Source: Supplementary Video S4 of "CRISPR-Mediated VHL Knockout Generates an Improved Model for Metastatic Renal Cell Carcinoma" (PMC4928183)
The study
The authors use CRISPR/Cas9 to knock out the tumour suppressor VHL in RENCA cells, a mouse renal carcinoma line, and compare the knockout cells (RVN) with control cells (RC) that received guide RNAs against Renilla luciferase. They test cell shape, growth, movement and behaviour in mice.

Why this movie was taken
It is part of the tests of cell movement in culture. RVN cells were plated in a dish and the next day a scratch was made through the cell layer with a 10 µl pipette tip. Single panel, phase contrast, 10X, no fluorescent marker shown. One image every 15 min for 18 h (73 frames). The delay between scratching and the first frame is not stated; no scale bar or clock.

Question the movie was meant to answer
How do VHL-knockout cells behave at a scratch, and how does the open area change over time?

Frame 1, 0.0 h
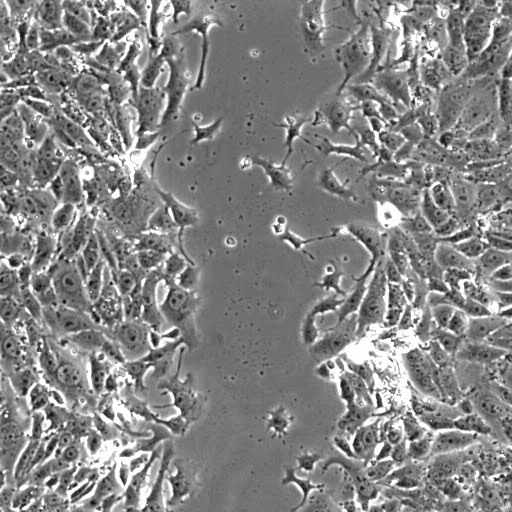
These are mouse renal carcinoma cells lacking VHL, the substrate-recognition part of a ubiquitin ligase that normally marks HIF-α for destruction when oxygen is present. Without VHL, HIF-α should accumulate even in well-oxygenated culture, and in other renal cancer cells this shifts metabolism, adhesion and often motility toward a more mesenchymal pattern. The scratch takes away neighbours on one side of the edge cells. Cells facing such free space typically polarise, push out actin-driven lamellipodia, grip the substrate through integrins and pull their rear forward, so the movie tests whether these cells advance as a sheet or as individuals. Division could also help fill the space.

The layer is now crowded on both flanks, with elongated and polygonal cells packed together, while the wound is open along its whole length. The margins are already ragged: some edge cells spread thin, broad fronts into the gap, and others extend long, narrow processes. Several spindle or star-shaped cells sit alone in the gap, mostly near one margin; they may be survivors of the scratch or early migrants, which one frame cannot distinguish. The very bright mass at that margin is probably heaped, damaged cells pushed aside by the tip.

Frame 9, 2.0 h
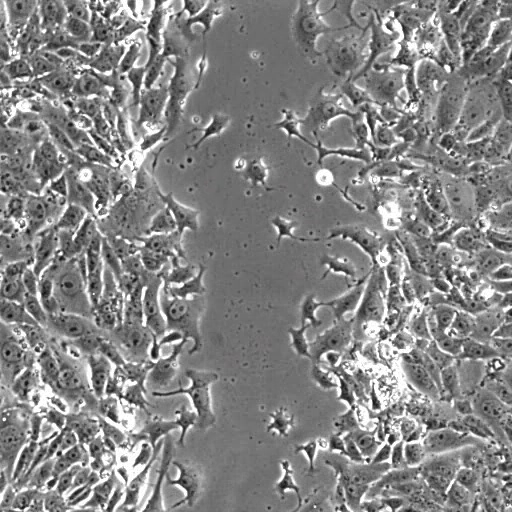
The knockout cells are responding to free space mostly by individual shape change, with only small, patchy advance. On the margin opposite the bright heap, one edge cell has pushed a broad, flat front into the wound while a long, thin tail still reaches back toward the layer. This front-rear polarity suggests Rac-driven actin growth ahead and slow release of rear adhesions. Beside the heap, two cells have moved slightly outward, yet the wound stays open along its whole length.

Most isolated cells extend and withdraw processes but travel little; one star-shaped cell has hardly moved, so polarity, not just space, may limit them. Another stretched into a spindle, then abruptly balled up between 1.8 and 2.0 h, leaving a thin retraction fibre. Mitotic rounding, sudden detachment or early death could each explain this; daughters would settle it. The heap is less bright and individual cells show within it, probably as debris disperses and survivors flatten, so it was not all damaged cells.

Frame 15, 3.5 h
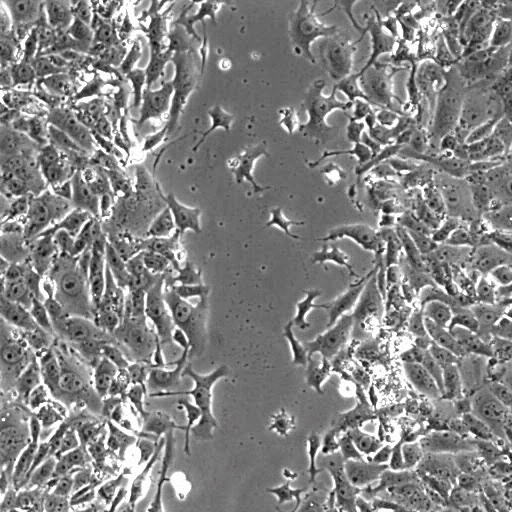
The knockout cells are still remodelling faster than they travel, so the open area falls only about 5% in this interval, and unevenly. The edge cell with the long tail has spread its front a little farther, but the tail still anchors it to the layer, suggesting rear release limits its progress. Its neighbours creep forward behind thin lamellae, and the heap-side half of the gap fills at least as much, partly through isolated cells that spread there.

Those isolated cells diverge: one in mid-gap has spread and elongated, another has lost its long process and contracted, and the spiny cell stays put. Adhesion and polarity therefore seem to differ from cell to cell.

The cell that balled up earlier becomes irregular from 2.8 h and is partly flattened by 3.5 h, without clear daughters. Respreading is plausible, though division or blebbing remains possible. Two edge cells now round in turn. One beside the heap changes from a flat, elongated body to a refractile ball between 2.2 and 2.5 h and stays round. A fan-shaped cell at the lower opposite margin rounds between 2.5 and 2.8 h and looks two-lobed by 3.5 h, perhaps dividing. Each rounding temporarily costs the margin a spread front.

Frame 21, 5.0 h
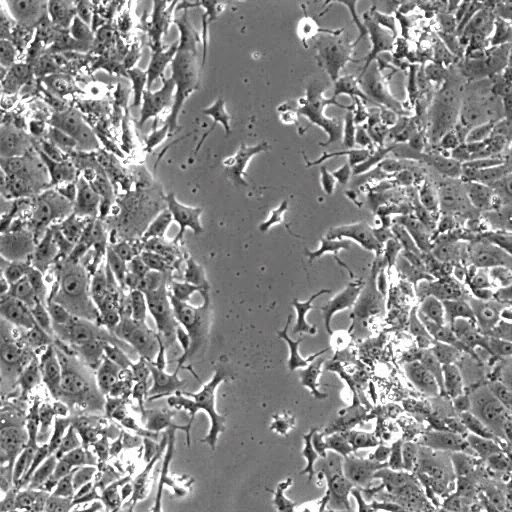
The knockout edge cells are now giving up spread area to rounding almost as fast as others gain it, so the wound scarcely narrows. Beside the heap, a flat edge cell begins contracting around 4.2–4.5 h and is a refractile ball by 4.8 h, still tethered to a neighbour by a thin strand. A broad cell farther along the same margin rounds between 4.5 and 5.0 h, keeping branched retraction fibres. Mitotic rounding, in which cells dismantle most focal adhesions and stiffen their cortex, is the likeliest cause, though detachment remains possible until daughters appear.

Division gains support from the cell that balled up just before 2.0 h: its bright body opens from about 4.0 h and by 4.8 h two small, adjacent, flattened cells lie in its place, probably daughters. On the lower opposite margin, the two-lobed body also begins to flatten into two dark parts. Proliferation may therefore help fill the wound.

Migration stays weak: one broad lamella creeps forward on the opposite margin, while the long-tailed cell narrows its front without releasing its tail. A mid-gap star-shaped cell becomes a spindle yet hardly travels, and the spiny cell remains still.

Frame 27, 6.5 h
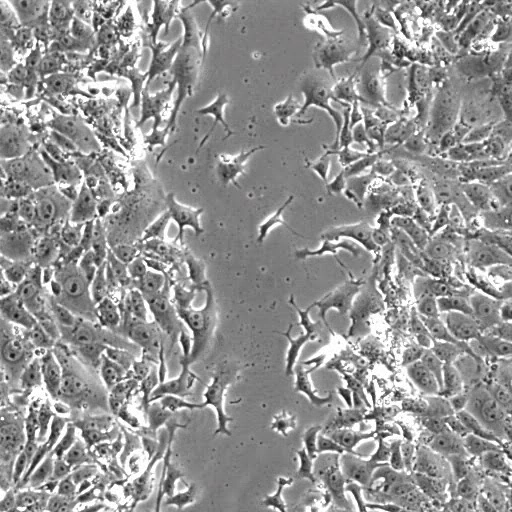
The knockout cells that rounded earlier are now leaving that state, and several do so as pairs, which strengthens mitosis over detachment. On the lower opposite margin, the fan-shaped cell that rounded near 2.8 h has become two flat cells with a clear space opening between them from about 5.8 h, so the margin regains one cell's area as two. The ball with branched retraction fibres stays round until about 5.5 h and is a clear figure-of-eight by 6.2–6.5 h, as expected during cytokinesis. A rounded cell deep in the opposite layer likewise becomes two-lobed from about 5.8 h.

Other roundings end without resolved daughters. The edge cell near the heap that had been a ball since 2.5 h flattens to a dark wedge by 5.5 h. The later ball beside the heap keeps its shape for about an hour, then between 5.8 and 6.0 h collapses into an irregular, forked outgrowth along its old tether. Retained fibres probably guide that respreading.

Two star-shaped cells near the heap draw together and touch, so some movement goes toward neighbours instead of across the gap. The mid-gap spindle lengthens nearly in place, the long-tailed cell stays tethered, and the wound barely narrows.

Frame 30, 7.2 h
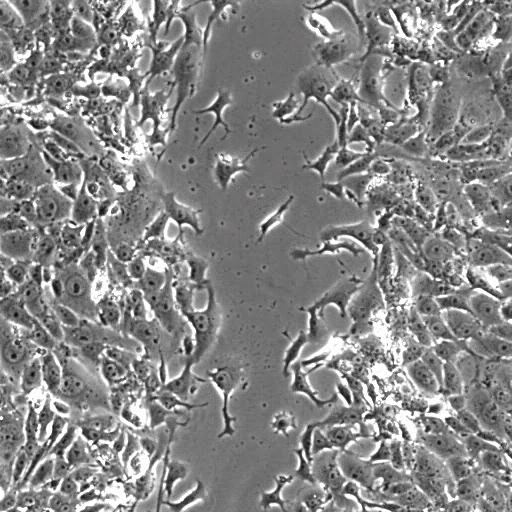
The long-tailed knockout cell now lets go. Between 6.5 and 6.8 h it parts from its original tail and from the neighbour's process beside it, and its remaining arms repolarise: the arm facing up the gap spreads into a broad fan, while the other, lying along the wound, becomes a straight new tail. Rear release was therefore slow but not blocked. Its axis runs along the wound, so polarity here is not simply set by free space.

One division is also completed. In the layer opposite the heap, the two-lobed body loses its brightness and flattens into two adjacent cells over about 45 min, good evidence for cytokinesis followed by daughter re-adhesion. The two-lobed body at the heap-side margin is dimmer but still compact, so its respreading lags. The sister cells at the lower opposite margin move farther apart. Two other cells inside that layer turn bright from about 6.8–7.0 h; one looks granular, so it could be dying instead of entering mitosis.

The two star-shaped cells near the heap separate again, one now abutting a spread edge cell; contact repulsion or weak adhesion could explain this. The mid-gap spindle and spiny cell barely move, and the wound stays open.

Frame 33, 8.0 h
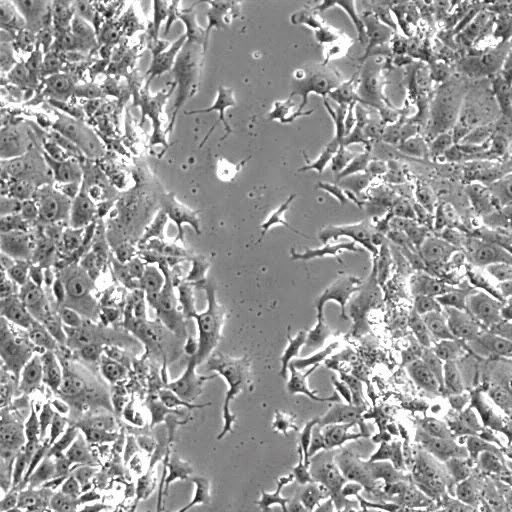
Rounding now reaches the isolated knockout cells, while local spreading continues at the edges. A star-shaped cell in the gap, nearer the margin opposite the heap, contracts mainly between 7.5 and 8.0 h into a refractile ball, keeping one branched process. That fits loss of adhesions before mitosis, but detachment or death would start the same way.

On the upper heap-side margin, the compact two-lobed body opens out and part of it flattens, supporting division with delayed respreading. Its flat neighbour contracts into a bright, irregular mass from about 7.8 h, so the margin gains little area. A broad cell deeper in that layer also draws into a thick, elongated body, showing that contraction is not confined to wound-edge cells.

On the opposite margin, the fan-shaped cell widens its front toward the gap, probably by Rac-driven protrusion, but its tail stays anchored. A nearby lamella also creeps forward. The spindle and spiny cell barely travel, and the wound remains open.

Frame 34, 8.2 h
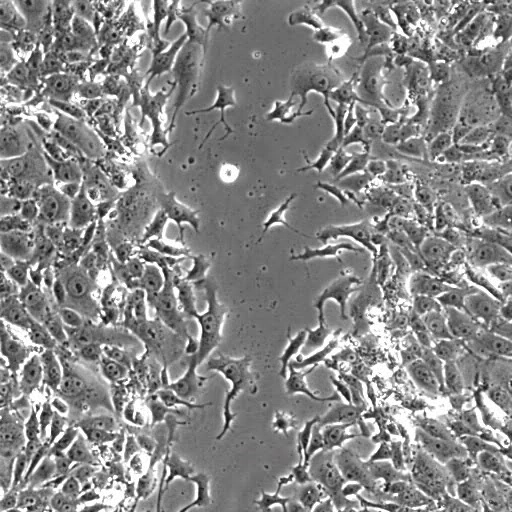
Two knockout cells complete their rounding in this quarter hour, while most of the others hold their shape. The isolated cell in the gap loses its last branched process and becomes a smooth, refractile sphere, almost in place. It must still be weakly held, because a free cell would probably drift. Mitotic entry is likely, since cortical actomyosin tension and falling focal adhesion would together produce a sphere, but a cell about to detach could look the same.

On the upper heap-side margin, the contracted mass also tightens into a ball, while the outer part of the neighbouring two-lobed body smooths and flattens, consistent with a daughter re-adhering. Just below, a broad edge cell extends its thin lamella toward the gap, a small gain of area.

Behind the heap, a cell that had stayed round since about 7.2 h loses its round form between frames, but an irregular bright body still lies in its place. It has therefore probably started to divide or respread and not floated away.

The spindle, spiny and tethered cells barely move, and the wound remains open.

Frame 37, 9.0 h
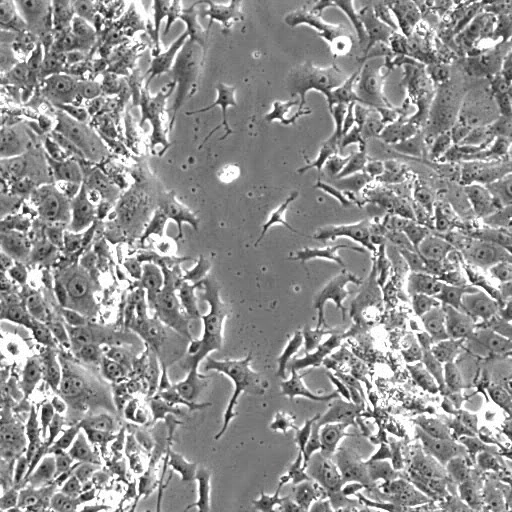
A new group of knockout cells is rounding up, mostly inside the crowded layers, so this behaviour does not need free space. In the layer opposite the heap, an elongated cell just behind the margin thickens by 8.5 h and is a compact, refractile ball by 8.8–9.0 h. Another deep in that layer contracts over the same period, leaving radiating retraction fibres, and a cell within the heap-side layer does likewise. Fibres still pinned to old adhesion sites around a shrinking body fit mitotic rounding, although no daughters are visible yet.

The isolated sphere in the gap becomes slightly oval and uneven from 8.5 h without drifting. This could be early division, but surface blebbing is equally possible. On the upper heap-side margin, the ball stays round.

The spiny cell, long unchanged, now loses its radial symmetry, perhaps beginning to polarise. The fan-shaped cell keeps its tail anchored, and the wound scarcely narrows.

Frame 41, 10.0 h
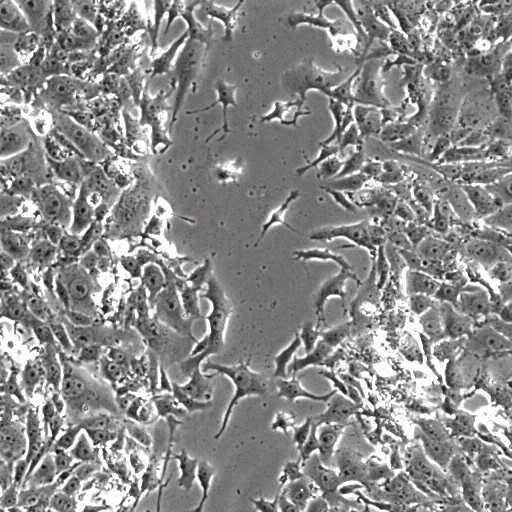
Several knockout cells that rounded up earlier now leave that state together, which strongly favours mitosis over detachment. The two balls in the layer opposite the heap, the one within the heap-side layer and the one at the upper heap-side margin stay round until about 9.2 h, then become two-lobed or irregular between 9.5 and 10.0 h. That timing, roughly an hour after rounding, fits cytokinesis followed by cortical relaxation and re-adhesion, though separate flat daughters are not yet resolved.

The isolated cell in the gap differs: it turns ragged and granular from 9.8 h without two clear lobes, so blebbing death is now as plausible as late division or respreading.

Next to one dividing ball, a flat edge cell rounds abruptly between 9.5 and 9.8 h into a refractile body, leaving a thin fibre over the wound and giving up margin. Its speed and the retained fibre match the earlier roundings, so this is probably another mitotic entry, and it helps explain why the open area does not fall in this hour. The fan-shaped cell broadens its front slightly, but its tail still holds. The spiny cell has not moved, weakening the hint of polarisation, and the wound stays open.

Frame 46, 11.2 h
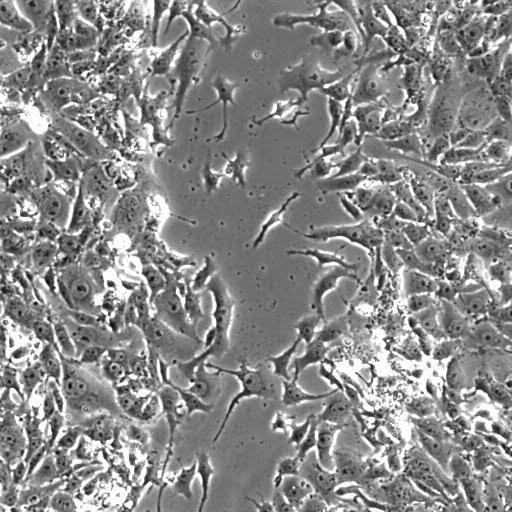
The knockout cells now gain ground faster: after a flat hour, the open area falls about 11% in 1.2 h as divided cells respread and edge cells advance. The isolated cell in the gap has probably divided, so the blebbing-death alternative in the last note now looks unlikely. Its ragged body flattens from 10.2 to 10.8 h, then separates by 11.2 h into two adjacent star-shaped cells. The earlier raggedness was probably daughters re-adhering, pushing out processes after the rounded mitotic cortex relaxed. On the upper heap-side margin, the two-lobed body likewise loses its brightness and opens into two darker, neighbouring cells, while an elongated cell beside it reaches farther into the wound.

Division therefore adds cells to the gap and margin, but the daughters stay close together and cover little ground. In the opposite layer, another cell becomes a compact ball by 10.8 h. The edge cell that rounded with a trailing fibre turns irregular from about 10.8 h but has not respread.

Lower down, the fan-shaped cell carries its whole body forward, nucleus included, and its lamella nearly touches heap-side cells. A flat cell from the opposite margin moves up behind it. The fan's tail still holds, so it stretches as the body leaves. Elsewhere the wound stays open.

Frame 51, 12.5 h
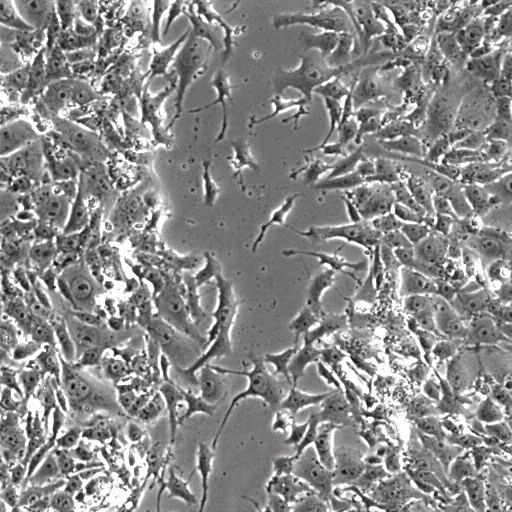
The knockout cells have closed the first bridge across the wound, while many cells respread after rounding. The fan-shaped cell's lamella meets the heap-side cells, so its body now links the two margins. Its nucleus has moved by more than two nuclear diameters toward the heap since about 7 h, so the bridge came from movement of the cell body behind its protrusion while the tail stayed pinned and lengthened. A flat cell follows from the opposite margin and covers the space it left. Whether cadherin junctions form at the bridge cannot be seen.

The two probable daughters in the gap move apart and diverge: one becomes a spindle, while the other stays ragged and trails a thin strand. On the upper heap-side margin, the dark daughter pair flattens and broadens. In the opposite layer, the compact ball holds until about 12.0 h, then loses its round, bright form by 12.2 h, probably ending mitosis, although daughters are not resolved. The edge cell that rounded near 9.8 h also dims, and two dark bodies lie in its place, perhaps daughters, with only a remnant of its fibre over the wound.

Within the heap, refractile cells thin out and one stretches into a long spindle, suggesting renewed adhesion. The spindle and spiny cell barely travel, and the wound above the bridge stays wide.

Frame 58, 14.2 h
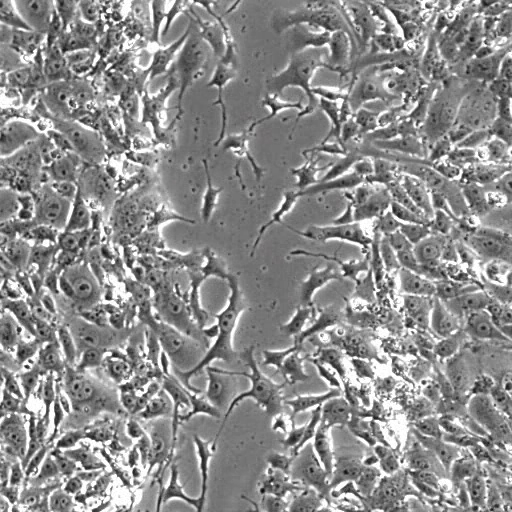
The knockout cells are now closing the wound at about its fastest, losing roughly a sixth of the remaining open area in under two hours, partly by meeting each other across short distances instead of advancing as a continuous front. Just above the first bridge, the long edge cell bows into the wound while staying joined to neighbours at both ends. Narrow openings already lay behind it, and they widen into one clear cell-free pocket by about 13.2 h. Adhesion at the ends and cortical tension along the body probably hold that arch.

The mid-gap spindle barely travels; an elongated heap-side cell reaches its upper tip. Higher up, a star-shaped cell shifts its body toward the opposite margin and joins a cell there, while its long process stays pinned. Below the bridge, the two elongated cells descended from the earlier lower-margin division link at their bases, and one approaches the fan-shaped cell's tail, still anchored. The fan's body hardly moves once in contact. Whether these contacts contain cadherin junctions is unknown.

Where the opposite-margin cell rounded near 9.8 h, a pointed process now extends along the line of its old fibre. In other cells, retraction fibres can preserve the adhesion pattern for respreading (PMC7614879), so reuse is plausible here. Upper heap-side cells flatten, but much of the wound remains open.

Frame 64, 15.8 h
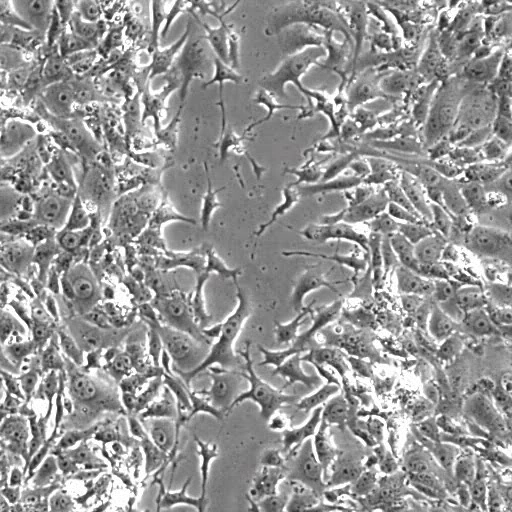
The fan-shaped knockout cell has finally released the tail it formed after its first detachment. Between 14.2 and 14.5 h the tail leaves its old site near the lower elongated cell, depositing a small remnant there, and then thins and shortens toward the opposite-margin cells. Adhesion turnover plus actomyosin contraction would explain that retraction, but the body barely advances afterward. It had already crossed the gap with the tail pinned and stopped on meeting the heap-side cells, so its new contacts, more than the tail, may now hold it in place.

Higher up, the star-shaped cell spreads into a triangle while its straight process reaches the ragged daughter, and a second star-shaped cell reaches that daughter from the heap side. Together they nearly span the wound as a thin chain, with no lamella filling the spaces. The ragged daughter's own older processes thin or break away, leaving small pieces without a visible nucleus.

The arched cell's upper end thins to a narrow link and its pocket widens, suggesting tension is drawing it out. On the heap-side margin, a crescent-shaped cell pulls away from its neighbour, trailing fine strands. The spindle hardly travels, and the wound remains substantially open.

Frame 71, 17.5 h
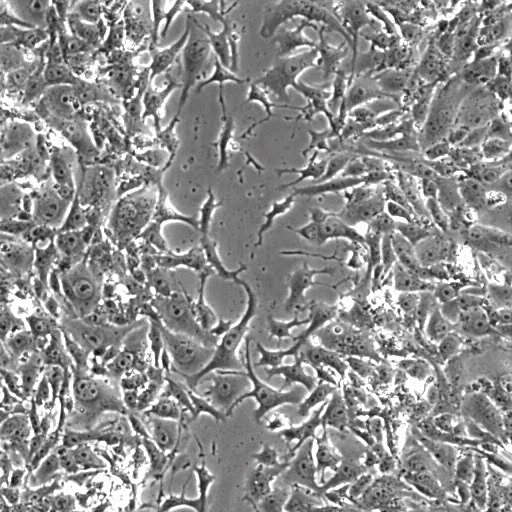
The knockout cells are now joining into a network: contacts subdivide the wound while open space persists between them, and the open area falls by nearly a fifth more. The elongated daughter of the isolated cell, which has drifted toward the opposite margin since its birth, meets the pointed process from that margin, and its lower end links by 17.0–17.5 h to the cell next to the arch. This chain closes off a new cell-free pocket. The arch bows farther into the wound and its pocket keeps enlarging, consistent with cortical tension between its anchored ends.

The original mid-gap spindle is a different cell: it stays in place, its upper tip against an elongated heap-side cell, while its lower process retracts and leaves a remnant.

Higher up, the second star-shaped cell shifts its body toward the triangular cell's tip, while a broad heap-side lamella approaches the same spot, making a second bridge likely. The ragged daughter smooths into a long spindle, so it has respread and is probably viable.

On the heap-side margin, the cell with the long process contracts again into a bright body by 17.0–17.5 h, leaving that process stretched over the wound; mitotic entry or failed adhesion could explain this. Below the first bridge, another cell withdraws its upper process, and the wound stays open.

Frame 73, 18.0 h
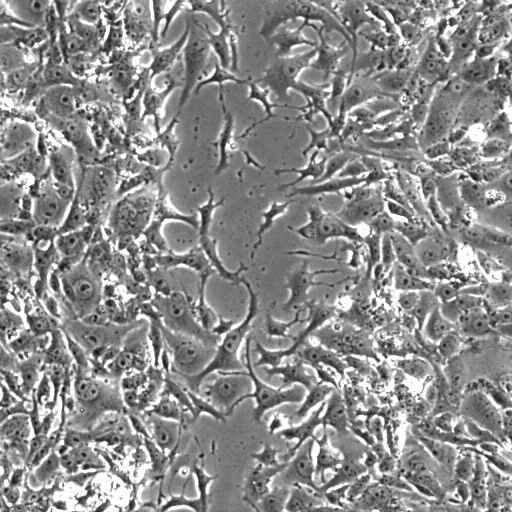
The knockout cells end the movie as a loose, branching network across a wound that is still open above and below the first bridge. The likely second bridge is nearly made at its tip: the triangular cell's point lies against the broad heap-side lamella and almost touches the second star-shaped cell, while the respread daughter stays near their thin processes. Junctions cannot be resolved.

Not every contact lasts. The original mid-gap spindle draws its upper tip back from the elongated heap-side cell by 18.0 h, leaving a small gap. The arch and its pockets hold, so tension and end adhesion seem roughly balanced. On the heap-side margin, the contracted cell does not become a sphere, and its long process shortens only slightly, which weakens mitotic entry. Below the respread daughter, a small branched piece with no visible nucleus, once the end of that cell's process, shortens; it is probably an abandoned fragment.

Over 18 h, protrusion, single-cell movement, probable divisions and local contacts reduced the open area by about 60%, more quickly after 10 h than before, without sustained sheet advance.

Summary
These VHL-deficient renal carcinoma cells respond to a scratch mainly as individuals. Edge cells push out lamellae and thin processes, probably actin-driven, while tails and contacts often hold them back. At 0 h the wound is open along its length, with a few isolated cells inside. To about 10 h the cells reshape more than they travel, and the open area falls by about a quarter. Repeated rounding from about 2 h, clustered near 9 h, removes spread area for roughly an hour or longer. Several of these cells then become clear pairs, so mitosis is likely; an isolated cell rounds by 8.2 h and yields two probable daughters by 11.2 h. The long-tailed edge cell drops its tail at 6.5–6.8 h, becomes the fan-shaped cell, moves its body across the gap with a new tail pinned, and bridges the wound by 12.5 h. It releases the second tail by 14.5 h and hardly advances further. Closure is faster after 10 h, and by 18 h contacts form a branching network around open pockets.

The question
The knockout cells narrow the scratch unevenly, through local protrusion, single-cell displacement, probable division and contacts, without a continuous advancing sheet. The open area falls from about 25% of the field to about 10%, a loss of 54–62% depending on threshold. It shrinks by about 0.6% of the field per hour before 10 h and about 1.0% per hour from 10 to 17.5 h. In the control movie, taken as Video S3 by file order, packed cells advance behind smooth, continuous margins and no cells visibly crawl out alone. That wound starts twice as wide and falls from about 52% to 44% of its field, roughly 0.4–0.5% per hour. The knockout field therefore loses nearly twice as much absolute area, and the mode of movement differs clearly. The movie answers the question for these two fields only: starting widths differ, the delay after scratching is unknown, division is not separated from migration, and attributing the difference to VHL loss needs replicates and rescue.

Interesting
First, the spiny cell stays almost in place for 18 h, even as neighbours reach it. It may be damaged, unable to polarise or unusually adherent. Its immobility is certain, its cause unknown. A viability dye with live actin and paxillin reporters would help distinguish these.

Second, margin cells round up and temporarily surrender wound area, while daughters stay near their birthplace; at one site a new process later grows along the line of an old retraction fibre. Division may therefore slow closure briefly before adding cells. Mitosis is likely for several cells, but the net effect is uncertain. A histone reporter, with and without a cell-cycle block, could separate these contributions.

Third, the fan-shaped cell advances more than two nuclear diameters with its tail pinned, then nearly stops when it meets the far side, even after the tail releases. The neighbouring arch bows over a cell-free pocket that about doubles in area from 14.5 to 18 h. New contacts and tension may restrain movement once cells bridge. The movements are clear, but the mechanism is a guess. Laser-cutting the arch or a bridge and measuring recoil, alongside cadherin imaging and low-dose myosin inhibition, would test it.

